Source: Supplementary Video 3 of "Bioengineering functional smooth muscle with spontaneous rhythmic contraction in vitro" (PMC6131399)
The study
The authors isolate a mixed cell population from the intestinal muscle of 7 to 10-day-old mice (smooth muscle cells, interstitial cells of Cajal and neuronal cells), grow it on different substrates and media, and test whether the cells keep their identity and function in culture.

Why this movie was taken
It is part of the test of the unsorted cell mixture grown for a week on a layer of STO cells (mouse embryonic fibroblasts, mitomycin C treated). The mixture comes from mice expressing EGFP under an actin promoter, so green marks the intestinal cells of all types and not the STO cells; it does not report calcium or cell type. Single panel, 680 x 512 pixels, widefield fluorescence (Olympus IX71). The methods give 5 frames per second for videos of this kind; there is no clock or scale bar in the frames. All cultures had serum medium for 4 days, then serum or F12 medium; which was used here is not stated with certainty.

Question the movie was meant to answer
Does the cultured cell layer move or change shape over time, and if so where and with what timing?

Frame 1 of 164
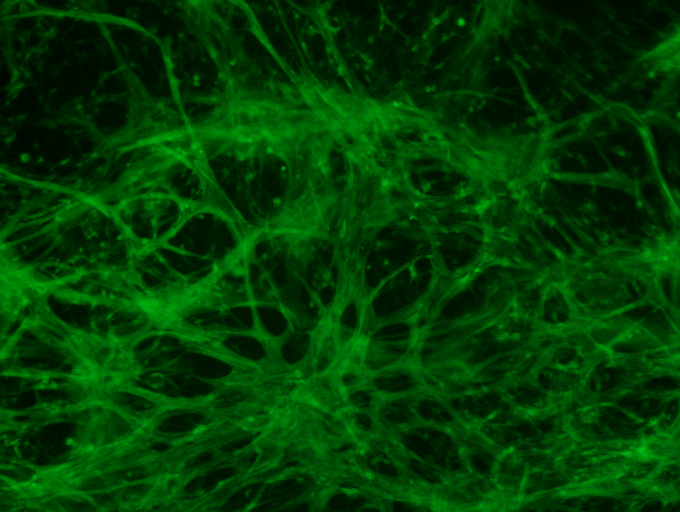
Smooth muscle cells, interstitial cells of Cajal (ICC) and enteric neurons from young mouse intestinal muscle have spent a week on a layer of growth-arrested STO fibroblasts, and here they have joined into a continuous, branching sheet. In the intact gut, ICC generate slow waves through calcium release and the calcium-activated chloride channel ANO1. The depolarization spreads through the coupled ICC network to smooth muscle, where L-type calcium channels open and myosin pulls on actin; neurons adjust the strength and timing. The movie asks whether this rebuilt mixture still makes the mechanical output: movement, where, and in what rhythm.

EGFP marks all the gut-derived cells, so it shows their shape and displacement but not which type they are or their calcium. The cells have gathered into long, aligned bundles that converge on dense nodes, with rounded gaps between them that probably hold unlabelled STO cells. The straight strands and smoothly curved gap edges suggest a network under tension, able to pass a local pull to distant cells. Long, aligned bundles would suit smooth muscle, but fibroblast-like gut cells could look similar. Small round bodies in the sparser areas may be debris or poorly attached cells. One frame cannot tell whether the sheet is resting or mid-contraction.

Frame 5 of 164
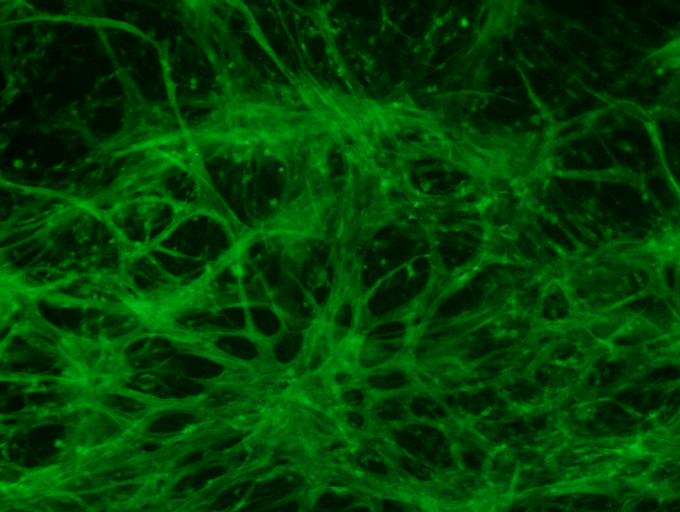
The sheet is already moving: the cells on the left are carried steadily leftward, while a long strand at the upper right shifts outward the other way and the dense bundle at the top centre barely moves. Because the two sides separate, stage drift cannot explain it; the tissue between them is being stretched. The leftward shift starts small and grows through the interval, about 0.8 s if the rate is 5 frames per second, far too fast for crawling.

The most likely driver is smooth muscle myosin pulling on actin after calcium entry, but these frames cannot separate contraction beyond the field edges from relaxation after an earlier contraction at the centre. On the left, nodes and gaps travel together and nearly keep their shape, so those cells are probably being towed through their attachments rather than each shortening strongly. A round body at the left moves with them, which suggests it is attached. Rhythm and pacemaker control remain untested.

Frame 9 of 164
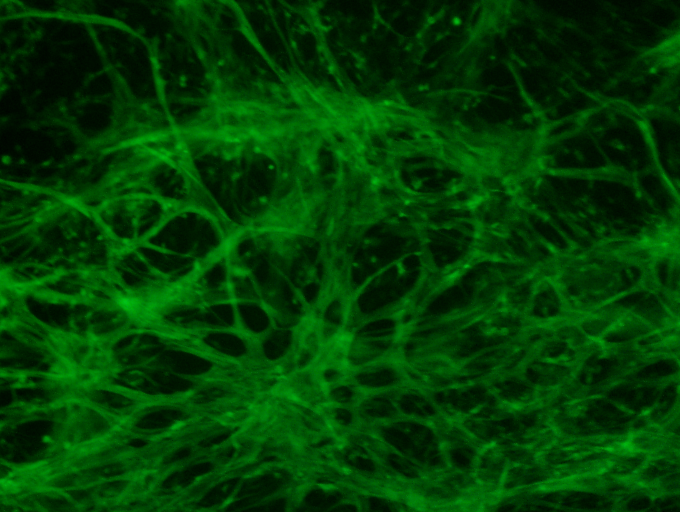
The sheet now moves almost as a whole: the left and central cells travel leftward at a rising pace, and the upper-right strands, which had shifted outward, slow, reverse and follow by about two thirds of the distance. The dense top-central bundle moves with them, so it is not the fixed anchor it first seemed. The lower-right cells are drawn out most, to about 9% more area than in the first frame, and no visible region shortens. The left-hand cells are therefore being towed, either by contraction beyond the left edge or by recoil as cells on the right relax after an earlier contraction.

Continuous bundles, held together by cell-cell and matrix attachments, probably transmit this force, and nodes and gaps largely keep their shapes. Several round bodies hold their places while strands pass them, which argues against a stage shift. They probably lie outside the moving sheet, which seems to glide past whatever holds them. Nothing has returned to its starting position, so rhythm and ICC pacing remain unproven.

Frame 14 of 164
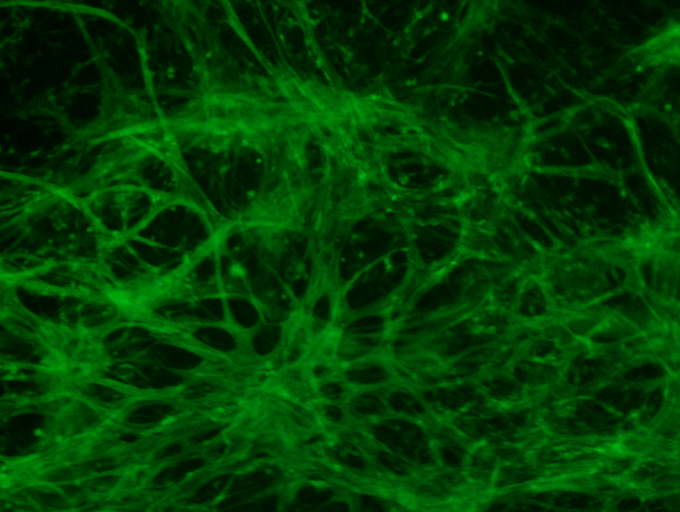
The sheet reaches the end of its leftward stroke. The cells gain speed until about frame 10, then slow and stop near frame 13, and by frame 14 the left, central and lower-right cells are just starting back, with the upper-right strands turning about a frame later. The right-hand strands cover about as much ground in this interval as the left-hand nodes, so the stretch across the sheet stops growing and the bundles move nearly as one piece.

At the turn the lower-right cells are at their longest, about 10% larger in area than at the start, and no visible region has shortened. The stroke therefore fits relaxation and re-lengthening of cells on the right, or a pull from outside the field, better than contraction of the cells seen here. The slowing would come as that pull meets the elastic resistance of stretched cells and matrix. If the rate is 5 frames per second, the stroke has lasted at least 2.4 s, a plausible pace for smooth muscle.

A round body inside a central gap keeps its place while the surrounding strands slide past it, so it probably rests on something outside the moving network. One turn is not yet a rhythm.

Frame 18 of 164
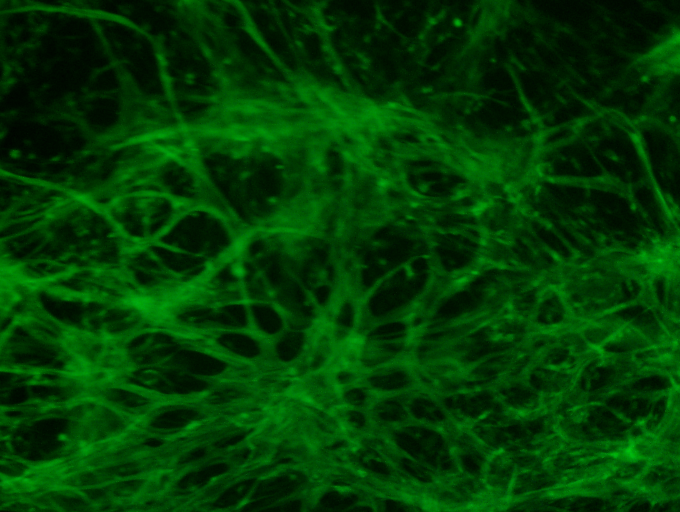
Cells on the right are probably contracting and drawing the sheet back. The whole sheet now travels rightward, gathering speed through frame 18, and the lower-right cells lose about 12% of their area, followed by a smaller loss in the right-centre cells. The left and central bundles move about twice as far as the upper-right strands, because they are being pulled toward the region that shortens, and they keep their own size and shape. The fan-shaped patch beside the central strand has not yet shortened.

Calcium entry and myosin pulling on actin in smooth muscle would explain fast local shortening of this kind. Passive compression from the moving tissue could add to it, and the strongest contracting cells may lie beyond the field, but relaxation somewhere on the left would not by itself shrink the right side.

The round body in the central gap stays still while a strand slides across it. It held its place in both directions, so the stage is steady and the body is not floating with the sheet. One reversal shows that the movement is reversible, but not yet that it is rhythmic or paced by ICC.

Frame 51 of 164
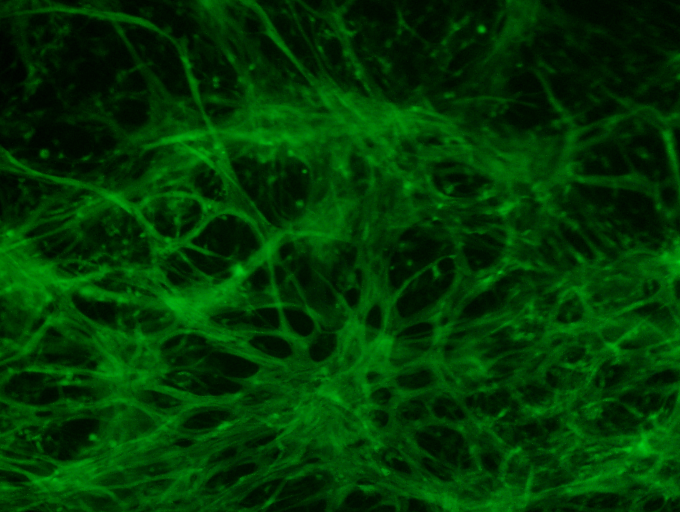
The sheet is now beating, and the contracting cells can be seen. In the first two rightward strokes a fan-shaped patch beside the central strand draws itself together in both directions, losing about 17% of its starting area by frames 22 to 24 and 29% by frame 37, with only partial relaxation between. It brightens as its EGFP is packed closer. Tissue on both sides is pulled toward it, as expected if smooth muscle there is shortening. The lower-right cells shorten two to four frames before the patch each time, so excitation may spread from them, though separate pacemakers are possible.

The third rightward stroke, ending near frame 51, is different: the lower-right and right-centre cells shorten but the patch keeps lengthening, so the upper-right strands slide rightward about twice as far as before instead of being held back. Contraction has failed to recruit the upper centre.

Rightward limits come about every 15 frames, near 3 s or 20 per minute if the rate is 5 frames per second. Rightward strokes are about one and a half times as fast as leftward ones, fitting active shortening followed by slower relaxation. The bright round body stays put, so the stage is not moving. ICC slow waves could set the timing, but spontaneously active smooth muscle remains possible.

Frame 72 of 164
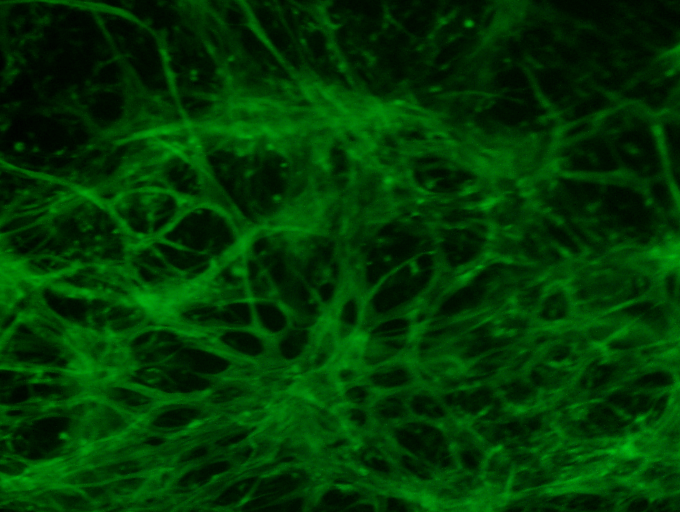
The upper-centre cells finish relaxing, and the sheet makes its longest leftward stroke so far, about twice the one before. The fan-shaped patch is back to its starting area by about frame 55 and does not contract again in this interval. The lower-right cells lengthen by over 10% during the leftward stroke and shorten again from about frame 64 to 70 as the sheet turns and travels right. Rightward motion is thus tied to shortening on the right, and leftward motion to its relaxation.

The left-hand turn near frame 65 comes about 19 frames after the one near 46, against roughly 16 before. This suggests a variable rhythm, about 16 to 20 beats per minute if the rate is 5 frames per second, which would suit a biological pacemaker in ICC or in smooth muscle itself.

The leftward stroke peaks faster than the return that follows, so recoil of the tissue, or a pull beyond the left edge, can be quick, and speed alone does not mark the active phase. The upper-right strands turn only about a frame after the left-hand cells. Bundles, nodes and gaps survive without visible tearing, and the stationary round body again lies beside a strand that has slid past it.

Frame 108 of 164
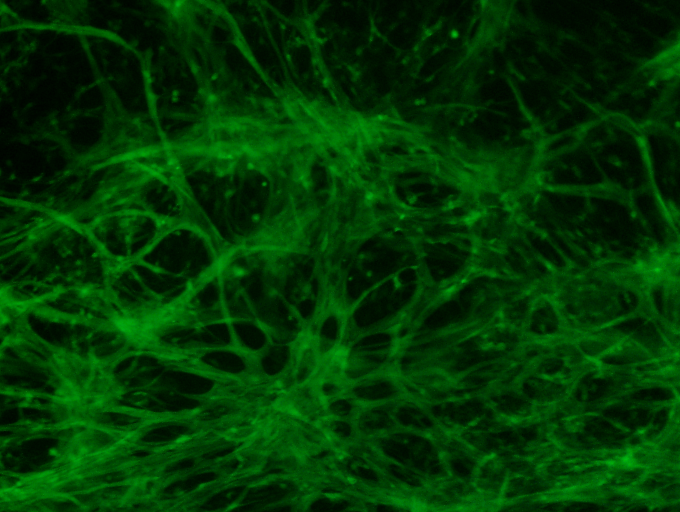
The beating spreads its work to new cells: the lower-left tissue begins to shorten, mostly in the downward direction, losing about 5% of its area by frame 90 and 12% by frame 107. This probably adds a second contracting region and pulls the left nodes down and farther left. Left-hand turns come near frames 83 and 102, so the cycle stays at 18 to 19 frames, yet at frame 108 the left tissue sits clearly lower and farther left than at the similar phase of frame 72.

The resting balance shifts at the same time. At successive rightward limits, near frames 75 and 90, the left nodes stop progressively short while the upper-right strands return to the same place, so the tissue between them is held longer. The lower-right cells still shorten on each rightward stroke, and the fan-shaped central patch stays relaxed, so for most of this interval the middle of the sheet is carried back and forth nearly as one piece by its edges.

The blurred round body and several smaller ones remain fixed, so stage drift does not explain the offset. Raised tone in the lower left, or incomplete relaxation there, could. Bundles and gaps keep their general form, so connections hold. ICC pacing remains unproven.

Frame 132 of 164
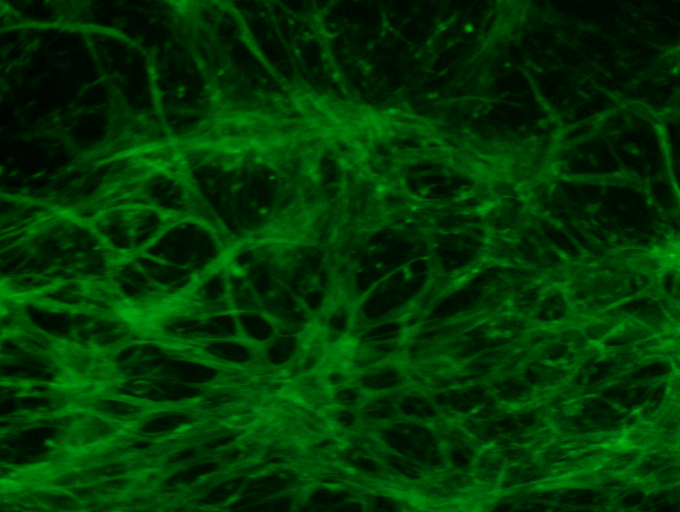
Two sides of the sheet now shorten in alternation. As the sheet starts left near frame 114, the lower-left cells shorten by about 8% of their area within five frames while the lower-right cells stay long. From frame 124 the lower-right and right-centre cells shorten, the lower-left cells relax, and the sheet is drawn quickly right until about frame 131. Each direction therefore has its own likely contraction, and the side that relaxes is stretched by the other.

The leftward limit near frame 124 comes about 22 frames after the turn near 102, compared with 16 to 19 earlier, or about 14 per minute if the rate is 5 frames per second. The leftward stroke is fast at first and then creeps, which lengthens this cycle. One cycle cannot separate normal variation from a slowing pacemaker.

The downward displacement of the left tissue eases, returns during the leftward stroke and eases again, but by frame 132 it is still lower than at rightward limits before frame 90, so raised lower-left tone may persist. The left nodes are then almost where they were at frame 108, while the upper-right strands lie well to the right of their earlier positions, so the upper tissue between is longer. Attachments survive. Motion alone still cannot assign the rhythm to ICC.

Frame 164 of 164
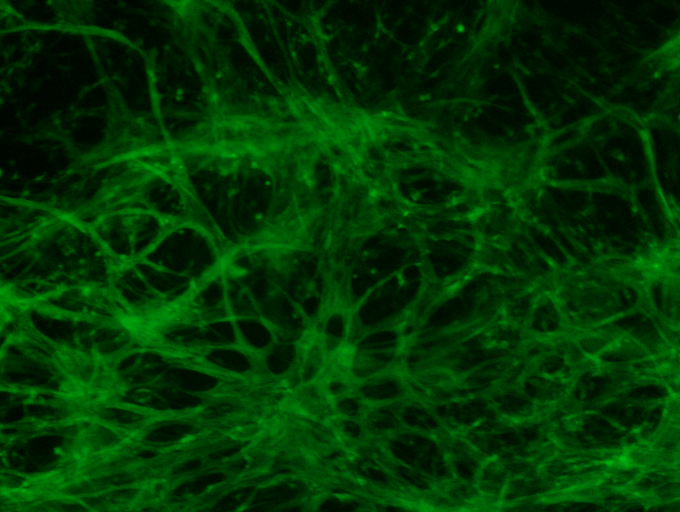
The fan-shaped patch beside the central strand contracts again, for the first time since early in the movie. Between about frames 131 and 139 it draws together by about 17% of its area and brightens, while the sheet is moving left rather than right. The left tissue then lingers near its leftward limit from about frame 136 to 143. The lower-right cells shorten next and pull the sheet quickly right to frame 148; the lower-left cells shorten as it goes left again, with a turn near 157, and by frame 164 it is on its way back.

The rightward limits near 131 and 148 are 17 frames apart, about 18 per minute at 5 frames per second, so the slow beat before was probably normal variation. The two edges keep alternating, but the patch fires late, about ten frames after the lower-right cells instead of two to four. It may be weakly coupled to them, recover slowly, or follow its own pacemaker.

The upper-right strands turn about two frames after the left nodes, a lag small enough for soft tissue to be towed. Bundles and gaps stay intact.

The mixture makes recurrent, partly coordinated contractions, probably by smooth muscle. Whether ICC pace them would need calcium or voltage recording and an ANO1 block.

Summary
Gut smooth muscle, ICC and neurons, grown on STO fibroblasts, have joined into a branched sheet that beats as a connected tissue. Probably, calcium entry lets smooth muscle myosin pull on actin, and cell-cell and matrix attachments carry the force from contracting patches to passive neighbours.

Left-hand leftward turns fall near frames 13, 30, 46, 65, 83, 102, 124, about 138 (a long hold) and 157. The lower-right cells shorten eight times, on every rightward stroke, about 18 frames apart on average (15 to 22), or 3.7 s and 16 per minute if the rate is 5 frames per second. In the intact mouse intestine, contractions at the ICC slow-wave rate run near 37 per minute (PMC7817771), so this culture is slower; temperature, young cells and culture could all contribute.

The contracting region changes. A fan-shaped central patch joins the first two rightward strokes, losing up to 29% of its starting area, then stays relaxed until frames 131 to 139. From about frame 85 the lower-left cells begin to shorten, and from about 114 they clearly alternate with the lower right. Bundles and gaps persist throughout.

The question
Yes: the layer moves and changes shape repeatedly. The whole visible sheet takes part, swinging by up to about 9% of the field's width. Round bodies across the field stay fixed while strands slide past, so the stage is still. The companion movie of an unlabelled culture likewise shows separate cells staying still while a sheet moves.

Shape change is local: lower right on every cycle, upper centre early and once late, lower left in the second half. Much of the left and middle is towed with little change of shape. Timing is clear in frames, but seconds depend on the assumed rate. The movie does not identify the contracting cells by type or show that ICC pace them. Passive compression may add to the shortening near the field edges.

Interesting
First, the lower-right cells shorten two to four frames before the central patch in the first two beats, but the patch then skips several beats and fires late. I am fairly sure of the pattern, not of the cause. Spread through coupled cells with intermittent failure, slow recovery, or a separate pacemaker could each explain it. Calcium imaging together with displacement, with and without a gap-junction blocker, would separate them.

Second, the left tissue shifts down and left from about frame 90, as lower-left shortening begins, and stays lower at the end, while the upper-right strands still reach their earlier rightward limit on some later beats. The fixed bodies do not shift, so drift is not the cause. Raised tone in the lower left is likely; a longer recording with a relaxant such as an L-type channel blocker would test it.

Third, the sheet seems to glide past fixed bodies rather than being anchored beneath its moving parts. I am moderately sure, because their depth and identity are unknown. Labelling the STO cells and imaging in depth would show whether the feeder layer moves with the sheet or stays on the dish.

